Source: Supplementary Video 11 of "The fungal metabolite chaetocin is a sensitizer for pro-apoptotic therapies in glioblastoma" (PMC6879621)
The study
The authors screen drugs that act on chromatin modifiers in cultured human glioblastoma cells, then test one of them, chaetocin, alone and together with agents that act on cell death pathways, including TRAIL, FasL and two BH3 mimetics.

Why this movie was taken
It is one of a set of four (control, chaetocin, ABT263, chaetocin + ABT263). This one is the ABT263-only condition. U87MG human glioblastoma cells in a 6-well plate were given ABT263 (1 µM), a BH3 mimetic that inhibits Bcl2 and BclXL, without chaetocin. Single panel, greyscale transmitted light, with no fluorescent marker described. Inverted microscope, 10x air objective, 37 °C, 5% CO2. Filming began right after the drug was added, one image every 5 min for 24 h (288 frames). No clock or scale bar is visible in the frames supplied.

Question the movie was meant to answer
How do the shape, attachment and survival of the cells behave over 24 h in ABT263 alone, for comparison with the other three conditions?

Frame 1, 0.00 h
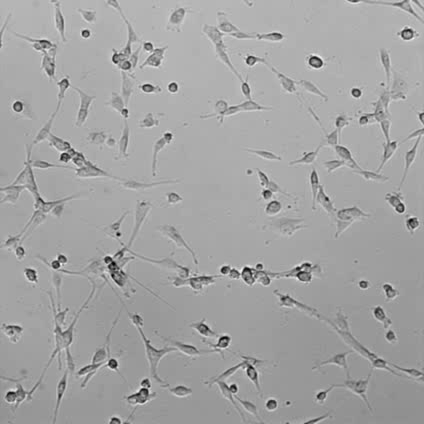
U87MG glioblastoma cells survive and move by gripping the dish through integrin adhesions and pulling with actomyosin, while microtubules support their long processes. Their mitochondria stay intact as long as anti-apoptotic Bcl2-family proteins (Bcl2, BclXL, Mcl1) hold Bax, Bak and the BH3-only activators in check. ABT263 occupies the BH3-binding groove of Bcl2 and BclXL but spares Mcl1, so this condition asks whether losing those two guards is enough to trigger outer-membrane permeabilisation, caspase activation, shrinkage, blebbing and detachment. In many solid tumour lines Mcl1 can compensate, so the outcome is open.

Filming starts right after dosing, so this frame is essentially the baseline. Most cells are attached and polarised: flat spindles or multipolar bodies, thin where spread, with long tapering processes that join neighbours into strands and loose networks, a usual habit of U87MG, which adhere to each other as well as to plastic. A minority are round and strongly refractile, alone or piled on the strands in small clusters. They could be mitotic, loosely attached after plating, or already dying; without a DNA or caspase marker one frame cannot separate these, and the drug has had too little time to be the likely cause. The sparse culture leaves open substrate for migration.

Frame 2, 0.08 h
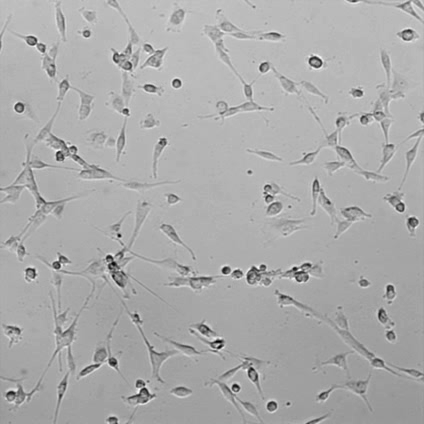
The network is remodelling through ordinary adhesion and contractility, with no sign of a death response. Most spindles keep their processes and contacts, while several of the initially round cells start to grip the dish. A few that were smooth or compact now put out short points or turn angular, probably as actin-driven protrusions form new integrin adhesions. Blebs could look similar at this magnification, but the loss of the compact, refractile outline in some of them favours spreading. This weakens the dying reading for that subset and fits cells recovering from plating or handling. Other round cells remain unchanged and unresolved.

Traffic runs the other way too: near the upper left edge, one cell's body has become compact at the end of a long, thin process, and a round cell in the upper middle has shifted toward its spindle neighbour, probably by actomyosin shortening or weak attachment. These shifts are sizeable for five minutes, but scattered and in both directions, so they cannot be credited to Bcl2/BclXL inhibition.

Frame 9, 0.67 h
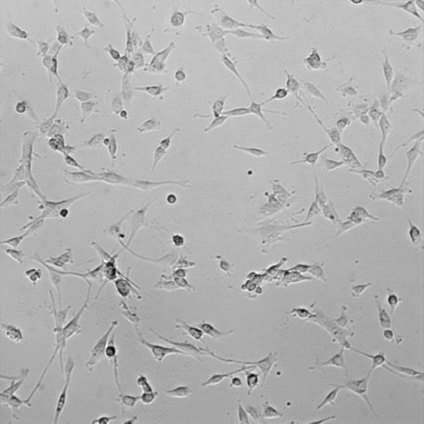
The culture is gaining attachment on balance: more round cells are spreading than spread cells are rounding up. The loose group in the centre has flattened, a lone round cell beside the central clump has become angular, and the large refractile cell at upper right spreads only near the end. This supports the adhesion reading for those cells, probably through actin protrusion and new integrin contacts.

Contractility runs alongside. The triangular cell at lower centre draws in its long process and shortens, while its spindle neighbour keeps a thin link to another cell. At lower right, the long strand pulls back and broadens.

Two isolated cells near the centre go the other way. One rounds within about 10 minutes and stays smooth and whole; the other slowly withdraws its tail and rounds by the end. Mitotic entry is plausible, as is early death; division or sustained blebbing would decide. Nothing yet suggests a collective response to Bcl2/BclXL inhibition.

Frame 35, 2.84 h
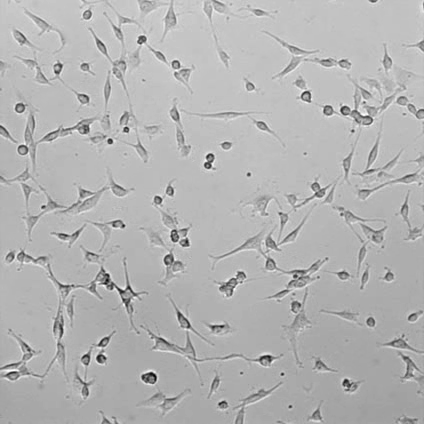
The attached cells are still viable and motile nearly three hours into Bcl2/BclXL inhibition: they keep elongating, shortening and exchanging neighbours, probably through actin protrusion and actomyosin traction. The central clump loosens as spindle cells extend along its edge, leaving a compact remnant, and the long horizontal strand at left is remodelled into shorter cells.

Rounding is often reversible. A cell at lower centre is round at 1.00 h but grips again by 1.42 h and later becomes a spindle, with no division seen. The body at the end of the long tether stays round for over an hour, then lengthens. Committed apoptosis would not normally allow such recovery.

The net gain in attachment has not continued everywhere: round cells gather along the upper-right strand, and a small cluster at lower left balls up late. Touching pairs could be daughters or neighbours. One of the two central round cells turns oval but stays compact, so its fate remains open. There is no culture-wide detachment, which fits Mcl1 still protecting mitochondria, or simply too little time.

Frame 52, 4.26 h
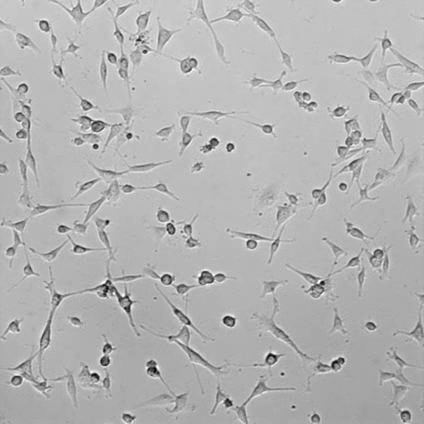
Death and proliferation are now running side by side under Bcl2/BclXL inhibition. Near the top left, the small refractile cell attached to a spindle breaks into a lumpy cluster by about 3.3-3.4 h and stays fragmented, the strongest apoptosis-like event so far. Caspase-driven blebbing would explain it, but a single case cannot be assigned to ABT263 without the control.

Left of the upper-right strand, two large smooth round cells stay compact for about an hour; one is already replaced by two smaller bodies at 4.18 h, and at 4.26 h four similar bodies occupy their place. Two cytokineses are the best reading, so at least some rounding was probably mitotic. Below the central clump, a spread cell rounds up smoothly after 4.01 h; it could be entering mitosis.

Most attached cells still pull and relink: left-of-centre spindles form new chains, and one that rounds at 3.51 h soon respreads. The central clump instead compacts. Widespread survival still fits Mcl1 protection, though that remains inference.

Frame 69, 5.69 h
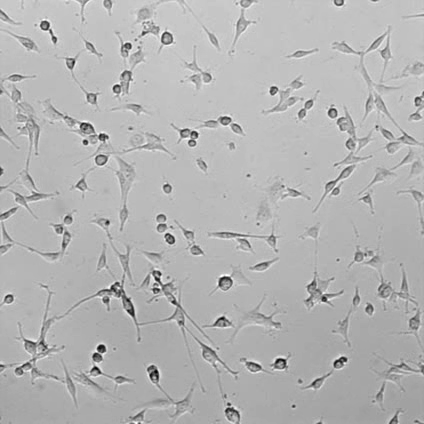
Division is now clear under Bcl2/BclXL inhibition. Just right of centre, a smooth round cell lying against a long spindle becomes two touching bodies by 4.68 h, and the large round cell left of centre stays smooth until 5.18 h and is two smaller touching bodies at 5.27 h, as expected when the actomyosin ring completes cytokinesis. The four bodies beside the upper-right strand flatten and spread from about 5.0 h, strengthening the earlier reading that they are daughters re-forming integrin adhesions.

Rounding still has more than one outcome. A dark round cell below centre becomes angular and broad-based again by 5.44 h without visible division, while a spindle at mid-height drops its long link, rounds by 5.02 h and has not respread.

Death-like changes remain local. The fragmented cell near the top left does not recover, and another in the upper-left clump turns dark and lumpy around 5.0 h, probably apoptotic blebbing. A round cell left of the lower centre gives way to dark, irregular bodies by 5.69 h; apoptosis or crowding by neighbours could explain it. Most cells keep migrating and relinking, so at this stage ABT263 produces no culture-wide collapse.

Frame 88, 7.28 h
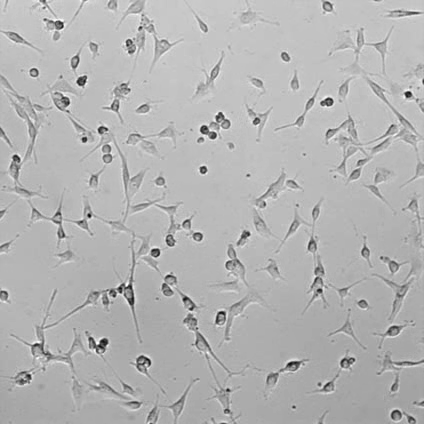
Individual cells are still switching between attached and rounded states under Bcl2/BclXL inhibition, but now one well-anchored cell has collapsed abruptly. The multipolar cell that tethered the lower-centre strands holds its processes through 7.11 h; by 7.28 h it has lost them and is a compact, lumpy body. Caspase-driven contraction and blebbing would explain that speed and texture, although sudden adhesion failure under tension could look similar, and only later respreading would tell them apart.

Division continues beside it. The large cell hanging below the upper-left clump rounds up smoothly, stays whole through 6.94 h and is two touching bodies at 7.11 h, as expected from cytokinesis. The two bodies left of centre, round at 6.19 h, flatten from about 6.5 h, supporting the earlier cytokinesis reading. At upper right, an isolated smooth round cell turns into a few touching lobes at 6.77 h and does not attach; blebbing during division and apoptotic fragmentation both fit.

The large stellate cell nearer the centre pulls in several arms, then lengthens, probably through actomyosin traction. In the upper centre, spindles shorten and join round neighbours in a compact cluster. Most cells remain attached, so death still looks sporadic, compatible with Mcl1 protection.

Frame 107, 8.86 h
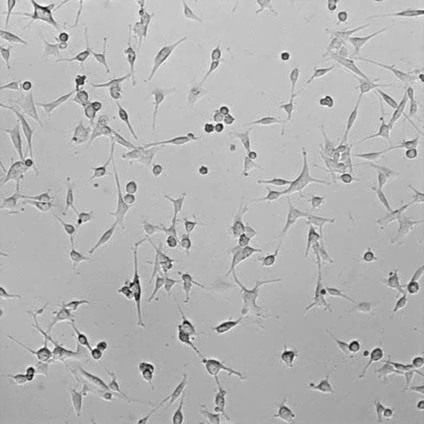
Proliferation is the clearest activity here: U87MG cells complete mitosis and re-adhere while Bcl2 and BclXL are inhibited. Beside the long spindle left of centre, a large smooth round cell seen by 7.78 h stays whole through 8.36 h, then becomes two touching bodies by 8.61 h, as expected from cytokinesis. In the lower-centre chain, two round cells give way to about four smaller bodies by 7.78-8.03 h, which spread into short spindles by 8.36 h, probably daughters rebuilding integrin adhesions. The smooth oval cell beside the triangular one instead lengthens into a spindle without dividing.

Tension also reshapes the network: the strand left of the dark spindle parts by about 8.03 h, and its small bodies clump against that spindle, perhaps by recoil.

The lumpy body lower in the chain has not clearly respread, so death remains possible, and the dark lobed cell near the upper left stays compact. Several isolated round cells are unchanged. Losses remain sporadic, still compatible with Mcl1 protection.

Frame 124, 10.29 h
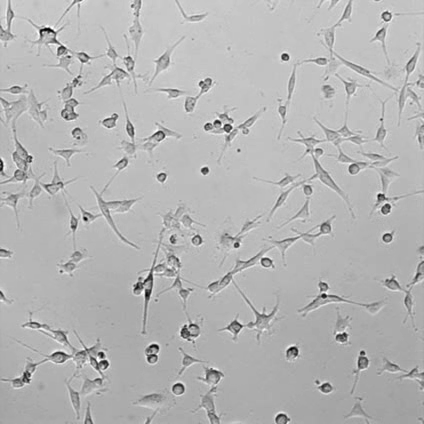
U87MG cells keep dividing, recovering from rounding and rebuilding contacts about ten hours into Bcl2/BclXL inhibition, so adhesion still outweighs death. In the upper centre, a round cell perched on a spindle stays whole through 9.78 h and is two touching bodies at 9.95 h, as expected from cytokinesis; a round cell at lower right becomes two-lobed by 9.62 h, a probable second division. The two bodies beside the long spindle left of centre stay round at first, then flatten by about 9.8 h, supporting the earlier cytokinesis reading. The dark oval cell below centre draws in, then extends several points by 10.29 h, a reversal that argues against committed apoptosis.

Traction also loosens the network. The clump at right opens into linked spindles, and the large stellate cell beside it narrows into one, probably by polarised protrusion and rear retraction.

The lumpy body in the lower chain, however, loses its lower link by 10.29 h and stays clumped without respreading, so death looks more likely. Near the bottom, a spindle rounds smoothly by 9.53 h and is still round; mitosis or early death is possible. There is still no collective collapse, compatible with Mcl1 protection but not proof of it.

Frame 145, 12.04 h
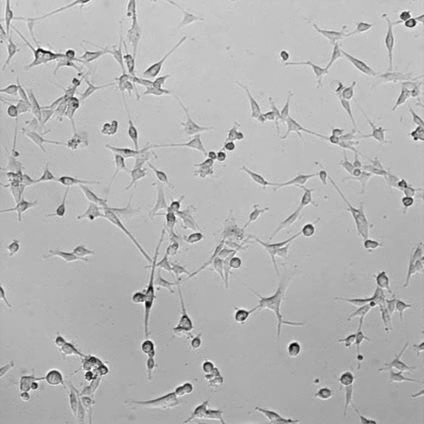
U87MG cells go on dividing about halfway through the ABT263 exposure, so Bcl2/BclXL inhibition has not blocked mitosis. Below the lower chain, a spread cell retracts from about 10.5 h, is large and smooth by 11.21-11.46 h and becomes two touching bodies by 11.71 h, as expected from cytokinesis. At 12.04 h one looks lumpy, which could be post-division blebbing during re-adhesion or damage. The smooth round cells near the bottom are also replaced by pairs by about 11.2 h, favouring mitosis over early death.

Two isolated round cells change less cleanly. One at right, smooth through 11.04 h, is a loose group of small lobes at 11.21 h; one at upper left, smooth through 11.54 h, is lobed at 11.71 h. Division with strong blebbing and apoptotic fragmentation both fit, and re-attachment would decide.

The lower-chain clump holds at least one viable cell, because a tethered, pear-shaped cell emerges from it by 11.46 h, although some of the lumpy material may be dying. An isolated round cell near the centre lengthens, probably through renewed integrin adhesion, while the dark cell below centre rounds again. Survival still predominates, compatible with Mcl1 protection.

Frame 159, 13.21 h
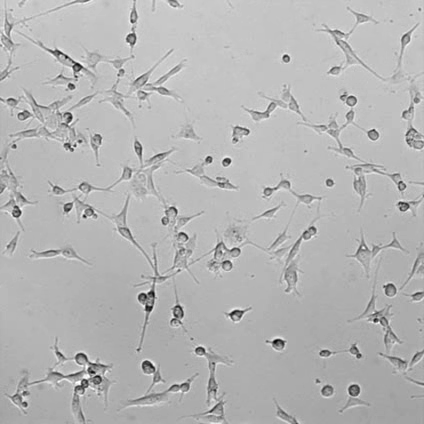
U87MG cells divide and recover attachment about 13 h into Bcl2/BclXL inhibition, while one cell undergoes a death-like breakup. In the lower-left chain, a very large smooth cell is still whole at 12.21 h, pinches at 12.38 h and is two bodies at 12.46 h; both bleb into a string of small beads at 12.63 h, and an attached, tapered cell lies there by 12.88 h. A round cell tethered right of centre also becomes two by 12.63 h. Vigorous blebbing can therefore follow normal cytokinesis.

The lobed, unattached body at upper left compacts into a round form by 12.63 h, then lengthens and grows a tail by 13.05 h, probably through new integrin contacts; lobing alone therefore does not mark apoptosis. Just beside it, a granular cell condenses by 12.21 h and breaks into several dark bodies by 13.21 h, which fits caspase-driven blebbing and fragmentation.

Below the lower chain, the recently divided pair, including its lumpy member, gives way to spread, elongated cells from about 12.6 h. The large stellate cell releases its round neighbour and joins the strand above by 12.79 h, probably by actomyosin retraction. At upper right, a stellate cell rounds smoothly; mitosis or early death remains possible. Losses stay scattered, with no collective detachment.

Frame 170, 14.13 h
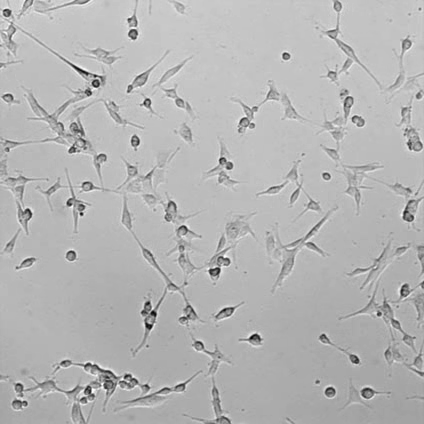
U87MG cells continue to complete mitosis 14 h into Bcl2/BclXL inhibition. Near the bottom, a large round cell becomes two touching bodies by 13.38 h, as expected from cytokinesis; by 14.13 h the pair is a lumpy group, probably post-division blebbing as in an earlier pair, though damage is possible. At upper right, a smooth round cell becomes two by 13.97 h, and another in the lower-left chain gives way to smaller bodies then, a probable division.

Attachment is lost elsewhere. Left of centre, one member of a linked spindle pair draws in by 13.71 h and is a smooth, isolated sphere by 13.97 h, so mitotic entry or early death is possible. The round cell against the dark spindle turns lumpy, then lengthens along it, arguing against fragmentation. At lower right, one long-round cell grows a tail, probably through new integrin contacts, while its neighbour stays round. Most cells remain attached, so there is still no collective death.

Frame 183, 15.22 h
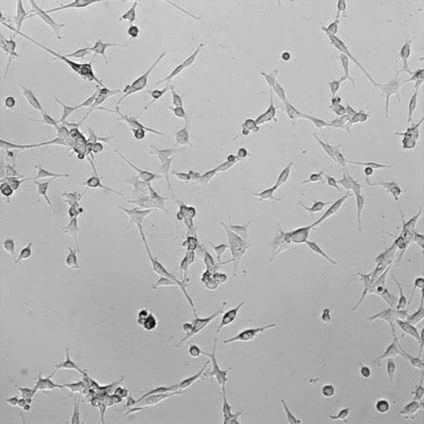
A long-attached cell now collapses as if dying, while another completes mitosis. The dark spindle above the lower-left chain keeps its long processes through 14.47 h, but by 14.72 h it and its companion have drawn into a dark, lumpy mass. Its last tether is gone by 15.05 h and it has not respread. Caspase-driven contraction and blebbing would fit that speed and loss of grip, though sudden adhesion failure is possible. The companion's earlier lengthening therefore did not show lasting recovery.

The isolated sphere left of centre becomes two touching bodies by 14.47 h, as expected from cytokinesis, which favours mitosis over early death; by 15.22 h the site holds a tapered, attached form, probably re-adhering.

Traction continues elsewhere: the cluster above centre stretches into a chain, and the short-armed cell right of the lower strands lengthens into a spindle by about 14.7 h. The small clump below the large stellate cells turns lumpier, its fate unclear. Death remains local at 15 h of Bcl2/BclXL inhibition, still compatible with Mcl1 protection.

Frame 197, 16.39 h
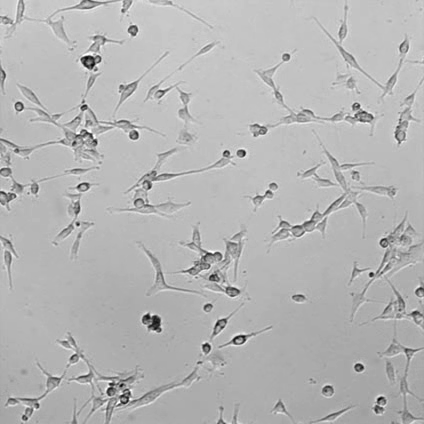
Death and division both continue after 16 h of Bcl2/BclXL inhibition. The dark, long-tailed cell at upper left shortens its process gradually but still has it at 15.89 h, then loses it and contracts into a dark, lumpy body by 15.97 h, within about five minutes. Caspase-driven contraction and blebbing would fit, though adhesion failure could start the same way. The mass left by the dark spindle has stayed lumpy and detached for well over an hour, which strengthens the death reading there.

Mitosis persists: near the lower right edge, a round cell becomes two touching bodies by 16.39 h. Right of centre, the thick body at the base of the strand rounds by 15.64 h and gives way to smaller bodies by 15.80 h, another probable cytokinesis.

Below the upper-left clump, a cell rounds by 15.39 h and regains points by 16.22 h without dividing, probably through renewed integrin adhesion. Farther down, the long central strand parts and its cell re-extends toward the compacting lower chain. Losses remain individual, still compatible with Mcl1 protection.

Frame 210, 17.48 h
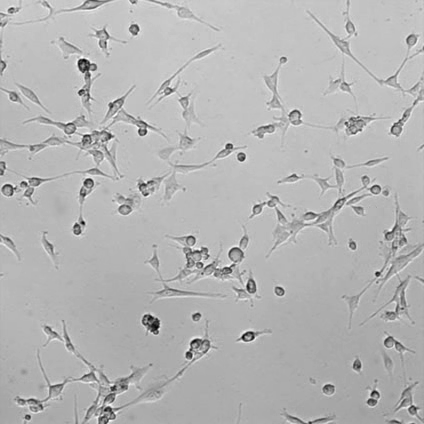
Rounding outpaces spreading over this hour, but the U87MG cells take several routes into it and death is still local after 17 h of Bcl2/BclXL inhibition. In the centre, a cell in the lower network becomes a large smooth sphere by 16.72 h and stays whole through 17.48 h; with a similar round cell in the upper-right strand, it could be entering mitosis, though neither has divided. Left of centre, a long spindle holds its arms through 16.89 h, then pulls into a compact pair by 17.14 h, probably by contractility overcoming its integrin grip.

Attachment still recovers: the isolated round cell at upper left lengthens into a spindle without dividing, and the lower-right pair puts out points only at the end, supporting the cytokinesis reading.

Both earlier dark, lumpy bodies fail to respread, strengthening the apoptosis reading. The upper-right clump turns coarsely beaded, suggesting blebbing or fragmentation, but its processes persist. Most cells remain attached, compatible with Mcl1 protection.

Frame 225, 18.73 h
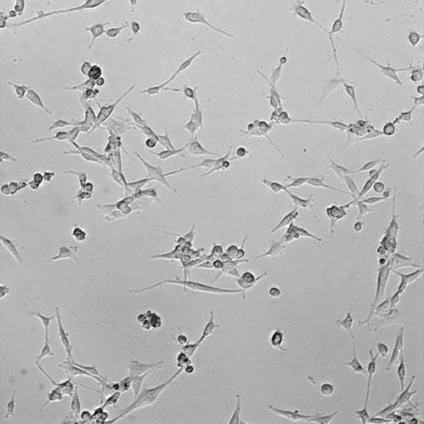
Apoptosis-like breakup and mitosis are both plain after 18 h of Bcl2/BclXL inhibition. The dark mass left by the collapsed spindle opens after 17.90 h into a cluster of rounded fragments, as caspase-driven blebbing would produce, making adhesion failure alone less likely. At the left edge, a cell with a long process still holds it at 17.56 h, turns lumpy by 17.73 h and has become part of a row of dark, rounded bodies by 18.06 h; death is a strong possibility, since none respreads by 18.73 h. Left of centre, the compact body at the foot of a long tether turns dark and lumpy by 18.06 h, then loses its link by 18.48 h and sits isolated, and is probably dying.

Below the left-hand network, a smooth round cell stays whole through 18.06 h and becomes two touching bodies by 18.23 h, as expected from cytokinesis. The large central sphere gives way to smaller bodies by 17.73 h, a probable division.

The right-hand network separates as cells retract and re-extend, leaving a beaded body by 18.31 h. The older beaded clump at upper right keeps its processes, so beading alone does not establish death. Most cells remain attached, still compatible with Mcl1 protection.

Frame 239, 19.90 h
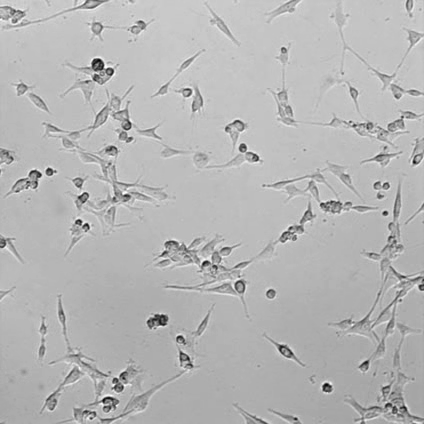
One isolated, long-rounded cell now looks to be dying, while another regains its grip about 20 h into Bcl2/BclXL inhibition. The smooth round cell near the bottom, right of centre, keeps its density through 19.23 h, then becomes about 40% darker by 19.5 h while its outline shrinks only about 10%, and it stays dense, as apoptotic condensation would produce. The dark oval cell above it elongates from about 19.15 h into a long spindle without dividing, probably through renewed integrin adhesion.

The isolated lumpy body left of centre loosens into several dark, rounded bodies. A tapered process joins it by 19.90 h, but the spread cell just below had moved up against it by about 19 h and probably supplied it, so recovery is not established. The older fragment cluster still does not respread, and a stellate cell right of centre becomes newly lumpy by 19.74 h, fate unclear.

In the right-hand networks, one smooth round cell breaks into a small group of bodies at 19.40 h and another becomes a pair at 19.65 h, both probable cytokineses. Most cells still pull and relink, so death remains scattered, compatible with Mcl1 protection.

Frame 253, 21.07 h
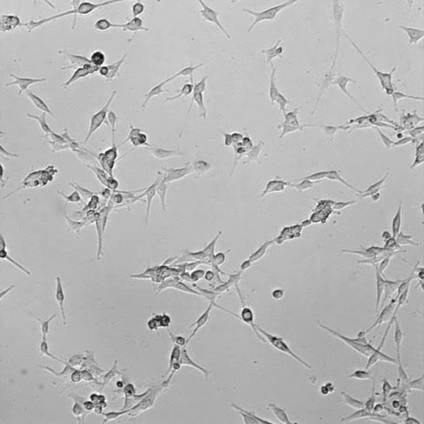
Apoptosis-like breakup advances in one cell while the attached U87MG cells remain motile at 21 h of Bcl2/BclXL inhibition. The condensed round cell near the bottom, right of centre, turns oval by about 20.2 h and is divided into two or three dark lobes by 20.8-21.07 h. Because it darkened abruptly first, after hours of rounding, and its lobes stay dense, huddled and unattached, caspase-driven fragmentation is more likely than cytokinesis. The older fragment cluster stays detached, while the lumpy body left of centre merges into the neighbouring network, so its fate can no longer be followed.

Traction rebuilds the left-hand network: its broad, sheet-like cells retract, then extend narrow arms and form a chain. The recovered dark spindle keeps its grip, and by 21.07 h an oval cell leaving the central clump links with it, supporting viability. In the upper centre, a long link is lost by 20.49 h and its cells gather into a lobed cluster, probably by actomyosin contraction, though blebbing is possible. Most cells stay attached, still compatible with Mcl1 protection.

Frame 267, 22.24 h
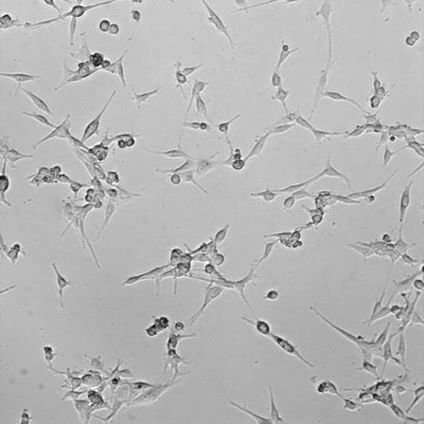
Mitosis and traction remain active after 22 h of Bcl2/BclXL inhibition. At the upper-right edge, a spread cell rounds smoothly by 21.49 h and becomes two touching bodies by 21.91 h, as expected from cytokinesis. The new pair near the top left is less certain, because a neighbour shortened toward the original round cell.

A second abrupt collapse occurs at lower left. The linked spindles there keep a long, thin outline through 21.83 h; at 21.91 h they have drawn into a lumpy body, which is dark and compact by 22.24 h, as caspase-driven contraction or sudden loss of grip would produce. The dark sphere at upper left, left by the long-tailed cell, also turns lumpy. Both favour local death.

Left of centre, the sheet-like cells lose their link to the network by 21.83 h; one is a smooth sphere from 21.66 h, possibly entering mitosis. The lobed upper-centre cluster opens into linked spindles, supporting contraction over general blebbing. Near the bottom, a spindle from the lower-right cluster reaches the condensed fragments by about 21.8 h and holds them at its tip by 22.24 h. It arrives from outside, so this is contact, possibly engulfment, rather than recovery. Most cells remain attached, compatible with Mcl1 protection.

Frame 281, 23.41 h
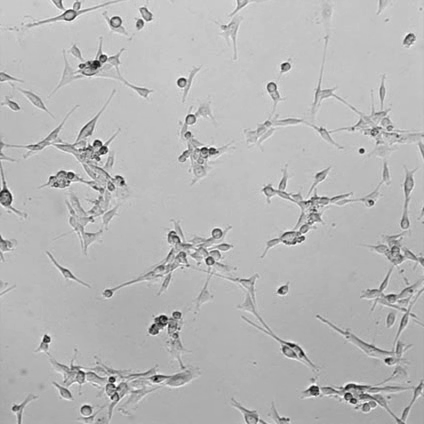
Traction and rounding dominate as the U87MG cells near the end of 24 h in ABT263, and most still hold the dish. The upper-centre spindles pull together and stay a compact cluster, probably through actomyosin contraction outpulling their adhesions. The central clump stays tethered and pushes a cell outward, while the isolated spindle at left lengthens.

Death-like breakup advances in two cells. The dark sphere at upper left, which has never respread since the long-tailed cell collapsed, comes apart into several small dark bodies by 23.25 h, as apoptotic fragmentation would produce. The lower-left body left by the collapsed spindles stays dark and compact for more than an hour without respreading.

Smooth rounding continues: a spindle atop the central clump becomes a large sphere by about 22.8 h, as does a cell above the upper-centre cluster. Neither divides, so mitosis remains only possible. The upper-right pair turns lumpy by 23.41 h, perhaps from post-division blebbing.

Near the bottom, the spindle that reached the fragments now links them to the adjacent strand. The older fragment cluster still does not respread. Scattered losses without collective detachment fit Mcl1 protection, but judging ABT263's own contribution needs the control.

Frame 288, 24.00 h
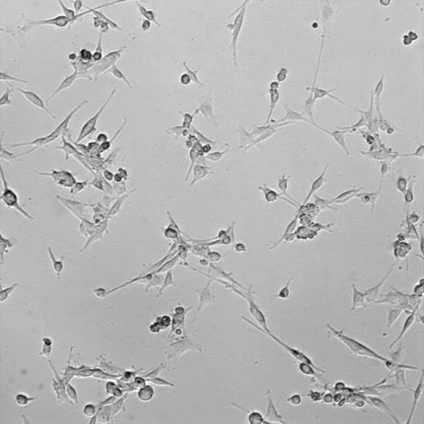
U87MG cells are still dividing and regaining attachment at the end of 24 h in ABT263. The smooth sphere at the top of the upper-centre cluster becomes two touching bodies by 23.58 h, as expected from cytokinesis, so its rounding was probably mitotic. Both bodies gain points as the cluster opens into spindles. The sphere atop the central clump also gives way to two smaller bodies by 24.00 h, a probable second division. At the end of the lower-left chain, a broad cell rounds within minutes and stays large and smooth, possibly entering mitosis.

Losses remain individual. At the upper-right edge, the pair formed by the recent division is a tight, dark, lobed group; daughters elsewhere in this culture stayed lobed before attaching, so apoptotic fragmentation is possible but not established. A small dense body drifts far across open substrate, probably unattached debris or a dead cell. The older fragment cluster never respreads, nor does the dark body left by the lower-left spindles, and the isolated left spindle shortens.

Across 24 h, ABT263 alone left most cells attached, motile and able to divide. Mcl1 protection could explain this, but was not tested here.

